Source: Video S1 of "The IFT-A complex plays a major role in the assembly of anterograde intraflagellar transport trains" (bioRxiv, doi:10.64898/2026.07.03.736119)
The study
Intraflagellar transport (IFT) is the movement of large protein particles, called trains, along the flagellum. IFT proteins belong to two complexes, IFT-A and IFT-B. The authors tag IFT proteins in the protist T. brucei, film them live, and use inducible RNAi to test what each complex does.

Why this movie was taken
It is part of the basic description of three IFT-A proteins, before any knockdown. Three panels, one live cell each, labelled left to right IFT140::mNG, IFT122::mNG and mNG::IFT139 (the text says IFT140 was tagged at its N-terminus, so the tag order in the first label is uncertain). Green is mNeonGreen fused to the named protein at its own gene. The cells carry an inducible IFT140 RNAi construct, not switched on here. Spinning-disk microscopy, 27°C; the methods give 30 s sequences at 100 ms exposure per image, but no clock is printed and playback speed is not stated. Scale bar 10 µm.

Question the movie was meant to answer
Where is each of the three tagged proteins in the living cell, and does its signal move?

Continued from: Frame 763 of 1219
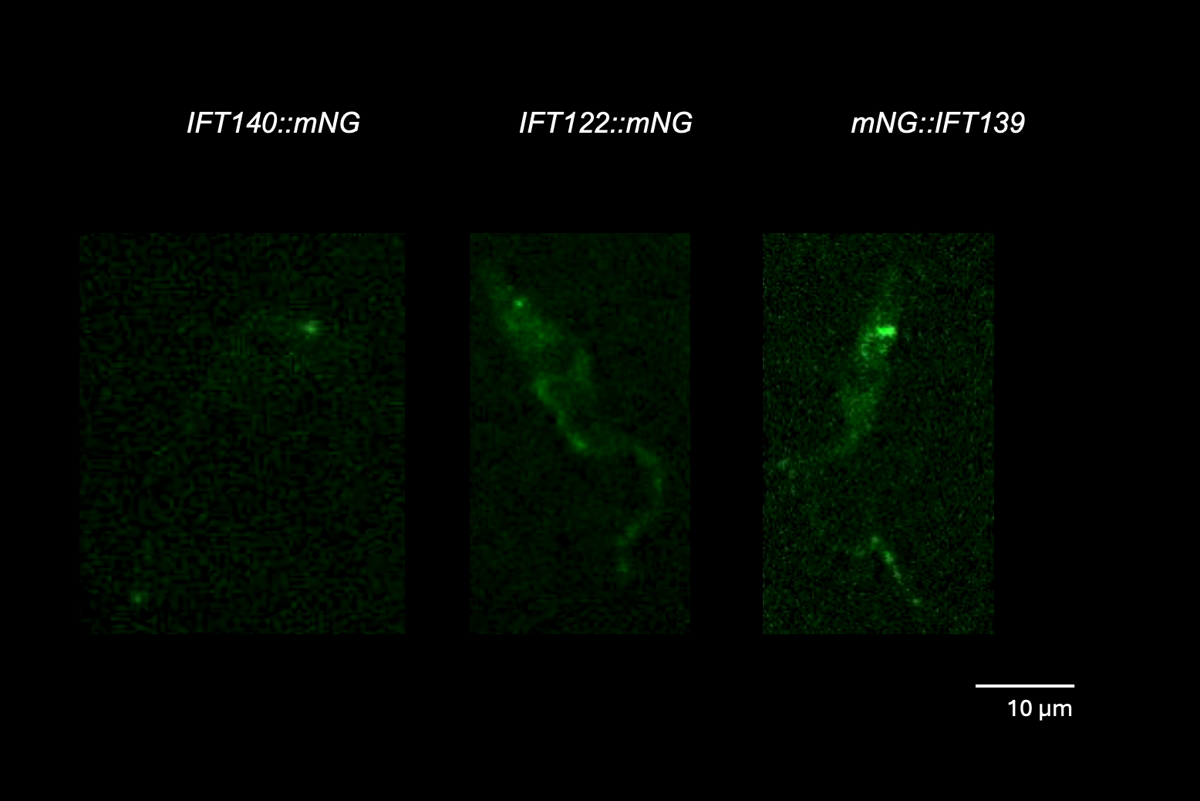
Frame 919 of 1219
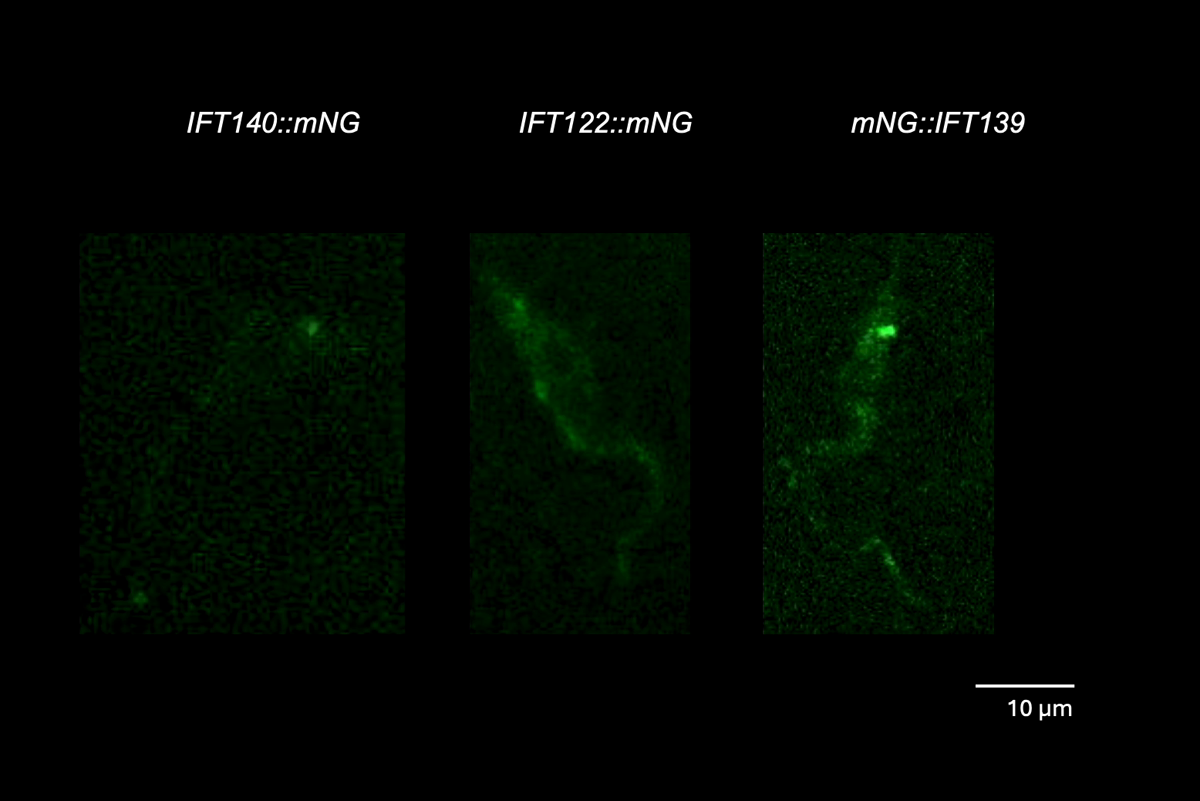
IFT139 deliveries continue on the loop. The train that had formed the hook merges into the streak by about frame 805. A fainter one then rounds the bend in the cell body and moves about 10 µm down the arc to the hook, and by the end new beads lie at the bend and 4-5 µm beyond it. Anterograde transport remains the best reading, and no return is resolved. Late in the interval the signal between the basal pool and the bend sharpens into a curved line down one side of the cell. This is probably the attached flagellum seen over the cytoplasmic pool, although no train is followed along it.

IFT140 also delivers again: its faint train crosses the last 4-5 µm to the tip by about frame 820, and another advances some 10 µm onto the free flagellum. The tip focus fades and recovers in place, favouring flicker or focus over lasting release, and the basal focus persists.

IFT122 still lines its flagellum, and a bead on the distal part probably moves 3-4 µm tipward. All its signal keeps dimming, as bleaching would cause.

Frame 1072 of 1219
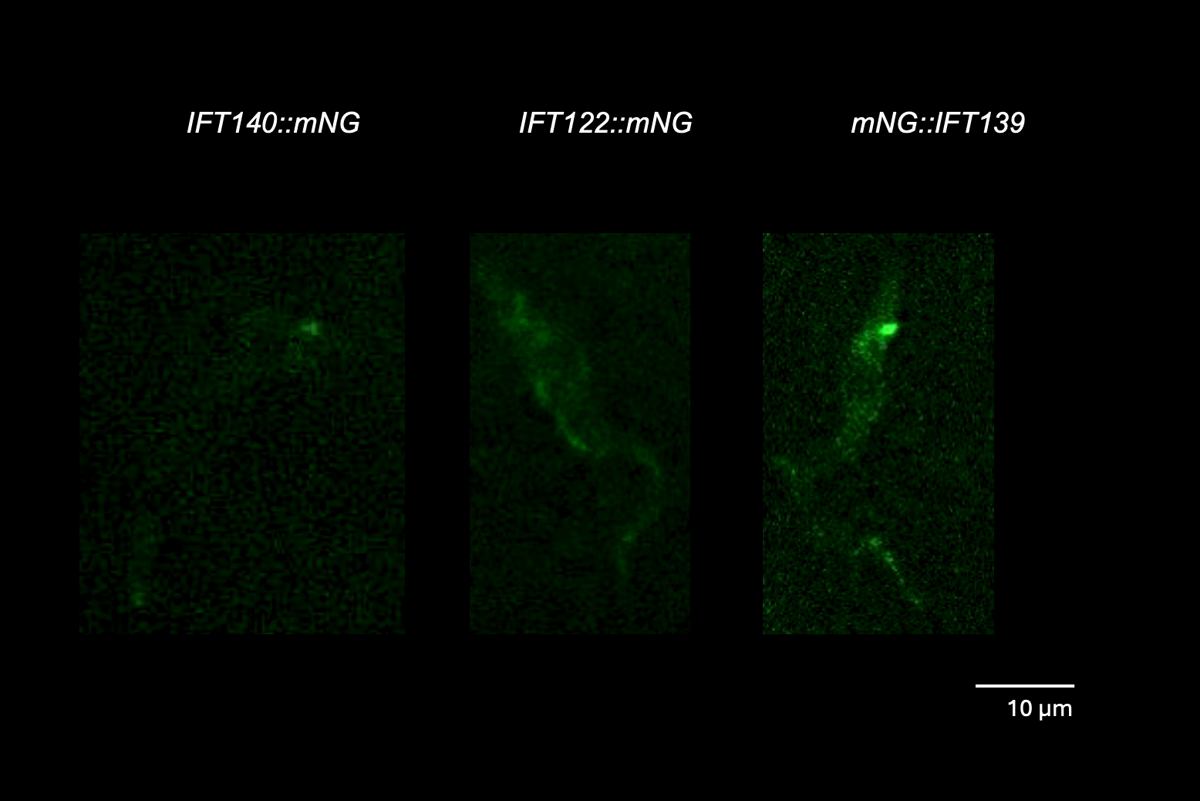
IFT139 trains keep supplying the distal flagellum. A bead at the bend in the cell body moves about 13 µm down the arc and nears the hook, while a second follows a few micrometres behind. A third, elongated train appears at the bend and creeps round it by only 3-4 µm. Slow passage at this bend and faster travel on the arc has become the regular pattern. The hook extends as material reaches it, again fitting kinesin-driven transport. Between base and bend, the curved line broadens into diffuse cell-body signal, so the attached flagellum is no longer distinct there.

IFT140's faint train completes the last 8-9 µm of the free flagellum, and the trail that appears behind the tip focus at the end is therefore more likely its arrival than a return. The basal focus persists.

IFT122 shows a bright spot that reaches the start of the free bend, then lies about 2 µm farther round it with little change in flagellar shape. It is probably a train, like those seen there earlier, but fades before it can be followed to the tip.

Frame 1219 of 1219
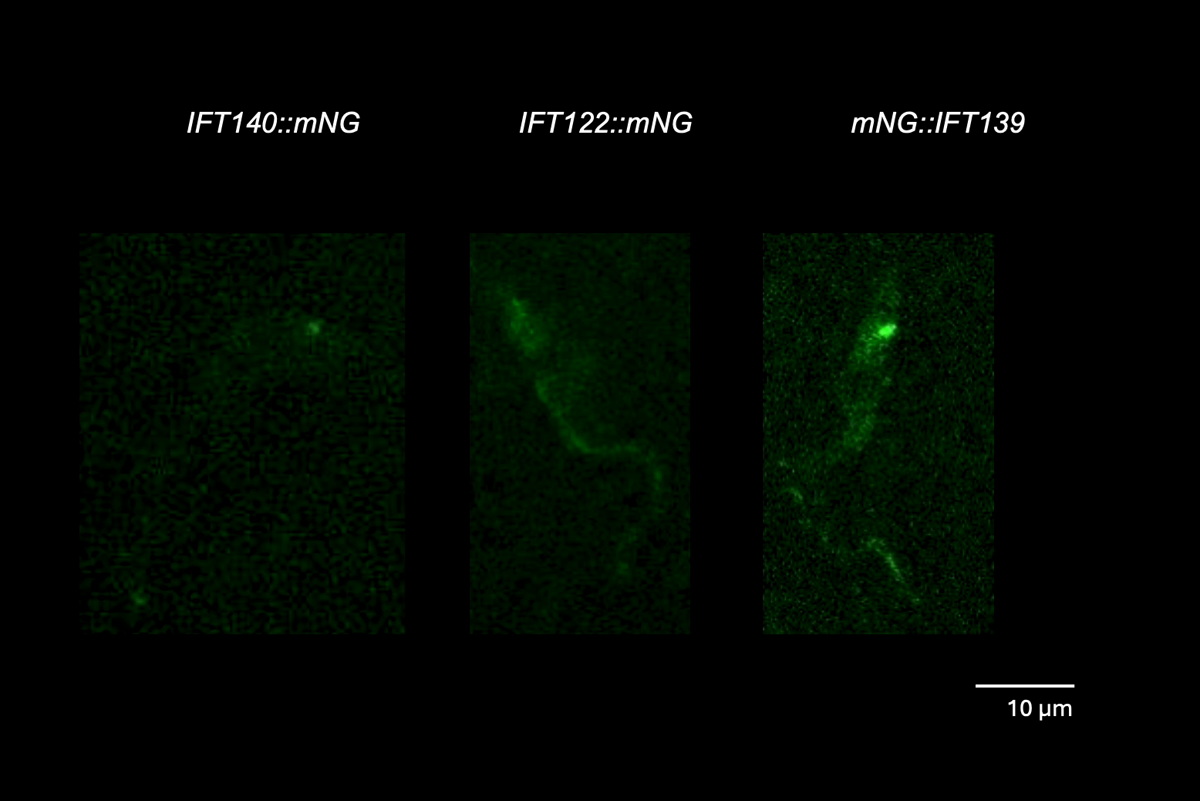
IFT139 trains keep feeding the distal flagellum up to the end of the movie. The beads that were on the lower arc reach the hook by about frames 1080-1105. The train that had been rounding the bend in the cell body moves about 4 µm onto the arc, then dims before its arrival can be followed. By the end a compact train lies on the arc beyond the bend, with smaller beads strung out to the hook. The arc keeps its shape, supporting successive kinesin-driven trains.

IFT140 keeps its basal and tip foci, and faint material beside the cell body still shifts some 5 µm tipward, although bleaching leaves too little signal to follow it onto the free flagellum. IFT122's bright spot at the start of the free bend mostly stays put, then blends into a smoother line as the bend becomes sharper, so no movement is added here.

Overall, all three proteins occupy the flagellum and a posterior pool, and all three move outward: IFT139 and IFT140 in repeated trains, IFT122 in fewer beads that rise above its continuous signal. No individual return train is resolved. This fits IFT-A riding outward trains, without showing its role in return.

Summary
Each trypanosome has one flagellum, presumably supplied from a posterior pool at its base. In other studies, kinesin-2 carries IFT trains to the tip and dynein returns them. No clock is printed, so times are frame numbers; each camera image lasts about six frames.

At frame 1, all three IFT-A proteins occupied the flagellum and cell body. IFT140 patches moved tipward from frames 1-19 onward, and one merged with the steady tip focus by about frame 235. IFT140 signal faded everywhere, probably through bleaching, yet faint trains kept reaching the tip (about frames 500, 620, 820 and 1065). One could be followed from near the base almost to the tip between frames 37 and 480.

IFT139 moved as separate trains round a sharp bend in the cell body and along an arc of flagellum into a bright distal streak. About ten were seen, from a bead joining the streak at frames 1-25 to trains still on the arc at frame 1219. IFT122 lined its flagellum almost continuously, but beads moved through it, most clearly over the distal flagellum at frames 85-145. No individual return train was resolved.

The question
The movie answers location clearly and outward movement for all three proteins. All lie along the flagellum, with a posterior concentration and cell-body signal (frame 1). The posterior site is probably the flagellar base, but no basal marker confirms it.

IFT140 moves tipward throughout, most clearly in frames 1-247. IFT139 does so best in frames 193-367 and 565-805, while the flagellum keeps its shape. IFT122 moves about 8 µm tipward in frames 85-145 and probably again in frames 289-343; other spots stay fixed at bends. Return transport is not shown: faint, fast trains could be lost in noise, as kymographs of another IFT protein in this species show trains both ways (PMC4003483). Steps were about 0.4-0.6 µm per image for IFT140, 0.6-0.75 for IFT139 on the arc and 0.85 for the clearest IFT122 bead. There are only about 203 images, fewer than 30 s at 100 ms would give, so these cannot be turned into speeds, and one cell per protein does not allow comparison.

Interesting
1. IFT140 keeps a compact tip focus that brightens by about a quarter when a train merges (frames 223-241), then loses the gain. Arriving material may be released quickly, although the focus flickers and bleaches along with the base and cytoplasm. Confidence is moderate for a persistent pool, low for rapid release. Photobleaching the tip and tracking recovery would test this.

2. Five IFT139 trains pass the sharp bend in the cell body at about 0.2-0.45 µm per image, then travel at 0.6-0.75 µm on the arc beyond. Trains may slow where the flagellum is strongly curved beside the cell body. Alternatively, a flagellum tilted in depth would look foreshortened there. Confidence is high for the apparent slowing, low for its cause. Three-dimensional imaging with an axonemal marker, in cells bent at different places, would separate these.

3. IFT122 has stronger cytoplasmic and continuous flagellar signal than IFT139, which shows separate trains over gaps. IFT122 may have a larger unassembled or diffusing pool, or more closely spaced trains. Confidence is low with one cell each and unmatched brightness. Two-colour tagging in the same cell, with FRAP and protein quantification, would separate these possibilities.

